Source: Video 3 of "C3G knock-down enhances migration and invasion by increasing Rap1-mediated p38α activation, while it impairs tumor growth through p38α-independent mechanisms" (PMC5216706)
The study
C3G is an activator (GEF) of the small GTPase Rap1; p38α is a stress-activated kinase. The authors remove or silence these proteins in mouse embryonic fibroblasts (MEFs) and HCT116 colon carcinoma cells, and test migration, invasion and growth.

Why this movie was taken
It is one of four videos comparing wild-type, C3G knock-down, p38α-/- and p38α-/- plus C3G knock-down MEFs. The file has no caption of its own; from file order it is probably p38α-/- MEFs without C3G knock-down, but this is not certain. Per the methods, a confluent layer was treated with mitomycin C to block cell growth, scratched in a straight line and put in serum-free medium. Single panel, phase contrast, no fluorescent marker. The first frame shows a vertical cell-free strip between two cell sheets. 193 frames; the printed clock (top right) runs from 0 to about 1 day 23 h 50 min, about 15 min per frame. Scale bar 250 µm (bottom left).

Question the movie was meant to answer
How do cells of this genotype behave at and behind the wound edges over time, individually and relative to their neighbours?

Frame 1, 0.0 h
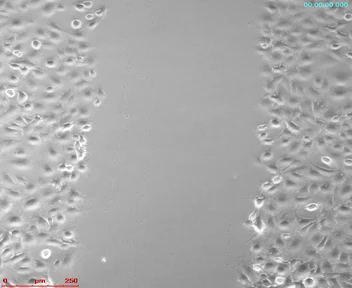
Two sheets of embryonic fibroblasts, probably p38α-/- with C3G intact, face each other across a strip about 550 to 600 µm wide that the scratch has stripped of cells. Fibroblasts normally enter such a space by pushing out actin-driven lamellipodia, gripping the substrate through integrin adhesions, and pulling up the rear. Rap1, which C3G activates, supports integrin adhesion and cell-cell contact, and p38α is known from other work to influence cytoskeletal dynamics and motility. The experiment therefore asks whether cells of this genotype advance as a sheet or break away singly, and how persistently they travel. Mitomycin C and serum-free medium should limit division, so closure should mostly reflect migration.

At time zero the cells have not yet visibly responded. Behind the edges they lie flat and crowded, some polygonal and some spindle-shaped, with no shared orientation toward the wound. Several margin cells are rounded or clumped and phase-bright, probably because the scratch tore their attachments; similar round cells within the sheets could be loosely attached, dying or in leftover mitosis, which one frame cannot separate. A few edge cells bear thin processes reaching into the gap, which may be retraction fibres or stretched remnants rather than new protrusions.

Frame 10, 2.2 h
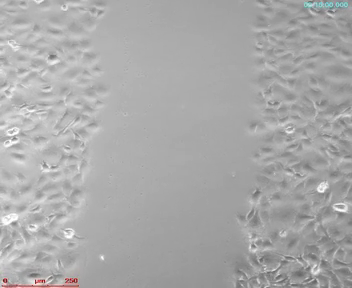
The margin cells are recovering from the scratch and beginning to migrate. Within the first half hour to hour, most of the clumped, phase-bright cells at both edges flatten, so they were mainly living cells that had lost grip, probably re-forming integrin adhesions and spreading by actin-driven protrusion. By 2.2 h many carry broad, thin fronts facing the gap, and each edge has moved in by only a few tens of µm at most. No cell has detached into the open strip: the front is ragged but still joined to the cells behind, which keep mixed orientations.

Several cells are also dividing. One at the right margin rounds up by 1.5 h, is a pair of round cells at 2.0 h, and is flattening again at 2.2 h; similar round-then-paired sequences occur within the sheet. This makes mitosis a better explanation for many of the earlier round cells than death or loose attachment. Mitomycin C has not stopped division, probably because cells already past DNA replication can still complete it.

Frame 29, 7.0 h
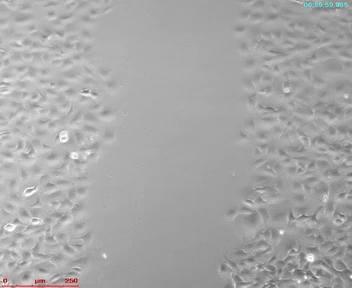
Both sheets are now migrating into the gap as ragged but connected fronts. Between 2.2 and 7.0 h the right edge gains roughly 40–60 µm in its leading stretches; the left edge gains similar ground midway along the margin but only about 10–30 µm lower down. That averages about 10 µm/h at best, and the gap is still about 430–530 µm wide. A few leader cells project ahead behind broad, thin fronts, probably lamellipodia, but none has clearly broken away; contacts with followers probably restrain them.

Rounding keeps interrupting the margin, with different outcomes. One left-edge cell rounds at about 4.2 h, is a pair at 4.5 h and has flattened by 5.0 h, and another pair appears behind the front at 7.0 h after rounding at 6.7 h, so divisions continue despite mitomycin C. Not every round cell is mitotic, however. A left-margin cell that rounds at 4.5 h stays single and bright, and its neighbour rounds at about 5 h and then breaks into irregular, granular pieces; one in the right sheet stays small and bright for hours. These are probably dying.

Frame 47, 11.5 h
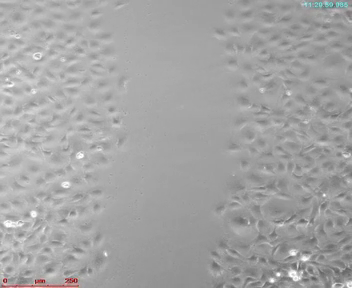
Both sheets keep migrating as joined fronts, and the lagging stretches are now catching up. Over these 4.5 h the recessed upper and middle right margin gains roughly 35–80 µm, while the cells leading its lower, already advanced part gain only 25–40 µm; the left edge gains about 25–65 µm. The gap narrows to roughly 345–430 µm. Leader cells extend only about a cell length ahead, and none crosses alone, so cell-cell contact probably still restrains them. A very large, flat cell at the right front travels with its neighbours; it may be polyploid or senescent.

Division continues: a cell behind the right front becomes a bright pair at 9.2 h and has flattened by 10.0 h. A left margin cell is round at 10.7 h, and spread cells occupy its site by 11.5 h, so rounding interrupts its advance only briefly. Several round cells in the left sheet persist for hours, however, and a bright cluster grows deep in the right sheet. These are probably dying or mitotically arrested, perhaps from mitomycin C damage or serum loss.

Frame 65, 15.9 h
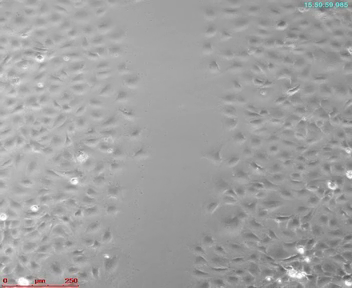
Both sheets keep crawling inward at a steady pace, and opposing leaders now make the approach uneven. Over 4.4 h most of the left edge gains about 30–65 µm, and the right about 30–65 µm, or roughly 7–15 µm/h. The gap is now mostly about 250–310 µm wide. Near mid-height it is only about 190 µm, where a left leader faces a right leader with a fan-shaped front, probably a lamellipodium, and a pointed tip. Neither has clearly left its followers. The very large right-front cell advances only about 20 µm, so its size probably slows it.

Division continues on both sides. A left-sheet pair at 12.2 h has flattened by 13.0 h; a cell at the right front itself rounds at 13.7 h, is a pair at 14.0 h and has re-spread by 14.5 h; a lower left cell rounds at 14.5 h and is an elongating pair by 15.0 h. By contrast, one right-sheet cell stays round from 12.2 h onward, probably arrested or dying. A long-lasting round cell in the left sheet turns granular by 13.7 h, which supports death there.

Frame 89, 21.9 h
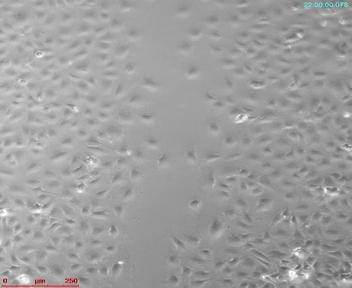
Migration persists in both sheets, but the right front is loosening as several of its leaders outrun their followers. Over 6 h the upper and lower right margin and the midheight left margin mostly gain about 60–90 µm, or 10–15 µm/h, while the lowest left edge gains only about 20–30 µm. The two facing leaders have each crawled about 80 µm along nearly straight paths; their bodies are now only about 95 µm apart and have not touched. Elsewhere the gap is roughly 140–255 µm.

In the upper right, one leader now has bare-looking space behind it, and a compact cell lower down stands similarly apart. These are the first likely breakaways, probably from weakened cell-cell contacts, although thin tethers could be invisible. The very large cell has narrowed and advanced about 55 µm, so size alone did not explain its earlier slowness.

Cells still divide at 20 h: two left-sheet cells that are round at about 19.7 h become pairs by 20.0–20.2 h and flatten by 20.8 h, and a right-sheet cell rounds at 20.2 h, splits at 20.5 h and re-spreads as two by about 21 h. Two long-round left-sheet cells turn irregular or granular, supporting death.

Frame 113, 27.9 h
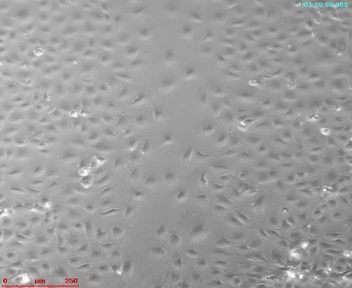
Migration continues on both sides, but opposing leaders now seem to stop or turn as they near each other. The facing pair at midheight comes within about 75–80 µm, body to body, by 23.9 h. The right leader then bows and holds its place, its body shifting inward or outward by no more than a few µm through 27.9 h, while the left one turns and crawls about 50 µm along the gap. Higher up, a right leader advances until about 24 h, then slips back roughly 20 µm as a left cell closes in. This resembles contact inhibition of locomotion, which embryonic fibroblasts are known to show [PMC4761371], although touching lamellipodia are not resolved.

Elsewhere many front cells gain about 35–60 µm, including the very large cell, while the lower left edge still lags. The compact right-hand cell and an upper-right leader travel with bare space around them, supporting breakaway. Bare space persists along the wound, with much of it about 100–165 µm wide.

In the left sheet, a bright cluster enlarges and a long-round cell persists, fitting death or arrest. A newly rounded right-sheet cell could be mitotic.

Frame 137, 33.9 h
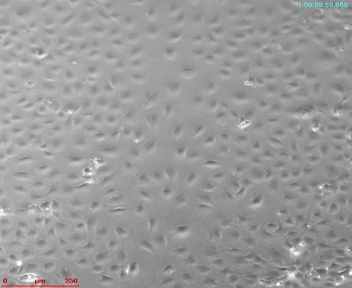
Cells from the two fronts are now bridging the wound in its middle stretch, turning it from a continuous strip into uneven pockets. A left leader gains about 45 µm diagonally and a right cell about 25 µm, leaving their bodies only about 70 µm apart, centre to centre. Thin lamellae may already meet, but contacts are not resolved. Higher up, opposing leaders barely move for 6 h despite nearby bare space, probably restrained by neighbours or less polarised; this fits contact inhibition but doesn't prove it.

Lower down, the very large cell still advances about 60 µm, roughly 10 µm/h, so motility isn't failing everywhere. The compact breakaway cell crawls about 45 µm, rounds with a bright rim near 29.9 h and stays single. Rounding therefore need not mean division here; partial detachment, arrest or stress is possible.

The left sheet's bright cluster breaks into smaller, irregular pieces, strengthening the case for death.

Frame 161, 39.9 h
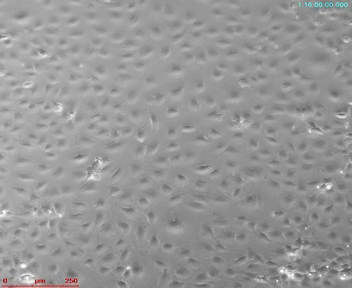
The two fronts have largely merged, and migration is giving way to infilling: cells from both sides now occupy the former wound along nearly its whole length, with only small bare-looking patches left. In the upper stretch, where opposing leaders had stalled, a right-hand cell crawls about 40 µm inward and facing bodies end about 60–65 µm apart, so that earlier restraint was temporary. At midheight, one slender cell lies along the left side of the seam, which fits turning after contact.

Division still contributes, even inside the wound. The midheight right leader that had halted opposite its counterpart rounds by about 36.2 h, is a bright pair at 37.0 h and has re-spread as two flat cells by 37.5 h, so not every cell was arrested by mitomycin C. Cells nevertheless remain sparser here than in the sheets, about 155 against 215–230 per mm², probably because migration and spreading close the gap more than division does.

The very large front cell gains about 25 µm by 37–38 h, then nearly stops as neighbours surround it, probably through contact inhibition. Another enormous flat cell lies deeper in the right sheet; mitomycin C damage could favour polyploidy or senescence. A bright left-sheet cell persists after 36.9 h, fitting arrest or death.

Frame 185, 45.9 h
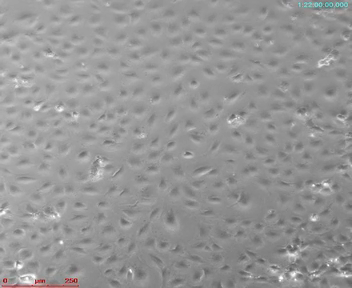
Wound closure is essentially complete, and the fibroblasts now rearrange within a joined layer rather than advancing. No continuous cell-free strip remains, although thin lamellae are hard to distinguish from small bare patches. Several seam cells lie along or obliquely to the old gap, while many cells behind them lie across it, probably because contact from both sides favours spreading along the seam. The slender seam cell flattens between 43.9 and 44.9 h. The very large front cell shifts only about 15–20 µm and lengthens along the gap, fitting contact restraint.

Deep in the right sheet, the other enormous flat cell loses its grip within an hour. It is broad and flat at 42.0 h, its centre thickens at 42.5 h, and by 42.7 h only one compact bright body remains at the side of its former footprint; from 43.0 h this is an elongated, irregular bright mass that stays put. The sequence shows retraction of a spread cell and no daughter pair. It probably lost adhesion, perhaps dying from mitomycin C damage or failing an attempted mitosis. In the left sheet, another bright cell appears by 41.9 h and persists, more consistent with arrest or death than brief mitosis.

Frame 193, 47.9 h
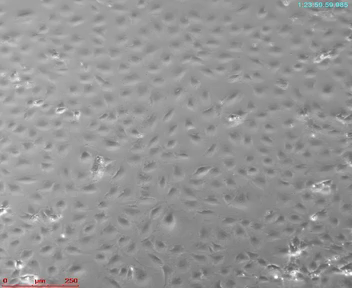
The fibroblasts have settled into a continuous layer, and the last two hours bring only local adjustment. Cells along the former seam shift by about 10–20 µm at most without shared direction, and the very large front cell barely moves, as expected if neighbours on all sides suppress protrusion. Two thicker, bright-rimmed cells near the seam flatten, one between about 46.1 and 46.9 h, with no visible daughter pair, so they were probably re-spreading.

In the left sheet, two of the persistently bright cells lose their compact shape and lengthen, which fits renewed adhesion. Long brightness alone was therefore weaker evidence of death than earlier notes implied. The granular cluster below them stays in place, and the collapsed mass in the right sheet has not re-spread, which still fits death or lasting loss of adhesion.

Overall, these cells, probably p38α-/-, closed the wound mainly as ragged, connected fronts with few breakaways, helped by a little late division; one movie alone can't attribute that to genotype.

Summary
Fibroblasts close a scratch by protruding into free space, gripping the substrate and pulling forward while contacts link them to followers. Over the first 2 h, rounded margin cells re-spread and formed broad fronts, probably lamellipodia. From about 2 to 22 h both sheets advanced unevenly, usually 5–15 µm/h, and lagging stretches partly caught up. A gap of about 550–600 µm narrowed to roughly 345–430 µm by 11.5 h and mostly 140–255 µm by 21.9 h, when a few right-hand cells had probably broken away. From about 24 to 34 h some opposing leaders stopped, turned or slipped back while others kept moving, and cells bridged the middle. The fronts had largely merged by 39.9 h. Afterward cells mainly rearranged, with little directed movement by 47.9 h. Round-to-paired sequences, frequent in the first hours and rarer later, show that some cells divided despite mitomycin C, one inside the wound at 37 h. The sparser former wound (about 120–160 cells per mm² against 200–250 in the sheets from 34 h on) suggests that migration and spreading did most of the closing.

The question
The movie answers the descriptive question in good part. Edge cells advanced mainly as ragged, loosely connected fronts (2.2–15.9 h), with leaders roughly a cell length ahead and only a few probable breakaways on the right (21.9–33.9 h). Motion fell off with depth: between 7 and 16 h front cells moved about 7–10 µm/h toward the gap, but those 200–300 µm behind only about 0.5–2 µm/h, rising to about 2–3 µm/h by 16–22 h. Followers were thus recruited progressively, not pushing from behind. The two facing midheight leaders were highly persistent, with net displacement about 98% of hourly path over 6 h, until they neared each other; then one halted and one turned along the gap. The layer was essentially continuous by 39.9–45.9 h.

In the companion movies (by file order: wild type, C3G knock-down, and p38α-/- plus C3G knock-down) the cells are more slender and start from denser sheets. Both knock-down movies send many separate cells into the gap, far more than here, and the C3G knock-down wound has filled by about 19–22 h; the wild-type clip, whose clock is unreliable, is mostly bridged by the same frame number. These cells therefore look slower and more cohesive, in line with p38α loss without C3G loss. With one movie per genotype and different starting densities, this is a comparison, not proof. Mitomycin C itself can slow fibroblasts, to about 7 µm/h in one dermal fibroblast assay [PMC7529912]. Phase contrast cannot prove adhesive contacts or resolve every thin lamella.

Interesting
1. Divisions continue long after mitomycin C: round cells become pairs and re-spread at about 14, 15, 20 and 37 h, the last being a former leader that had halted near its opposite number. Some cells probably escaped the drug or entered mitosis late. I am confident of division, less so of the cause. EdU pulse labelling with a histone reporter, across drug doses, would test this and measure its share of closure.

2. An unusually large, flat right-front cell crawled inward until about 37–38 h, then nearly stopped when surrounded, while another giant cell deep in the right sheet retracted into a bright mass within an hour (42.0–43.0 h) without dividing. They may be polyploid or senescent. Their size and behaviour are clear; their state is a guess. DNA content, senescence-associated β-galactosidase and tracking against normal-sized neighbours would test it.

3. Some left-sheet cells stayed bright for hours, then lengthened near the end, whereas granular clusters persisted. Prolonged rounding may therefore include reversible loss of adhesion as well as death. Confidence is moderate, because crowded cells could be confused. Live caspase and membrane-integrity dyes, with a nuclear marker and an adhesion reporter such as paxillin, would separate death, mitotic arrest and re-spreading.

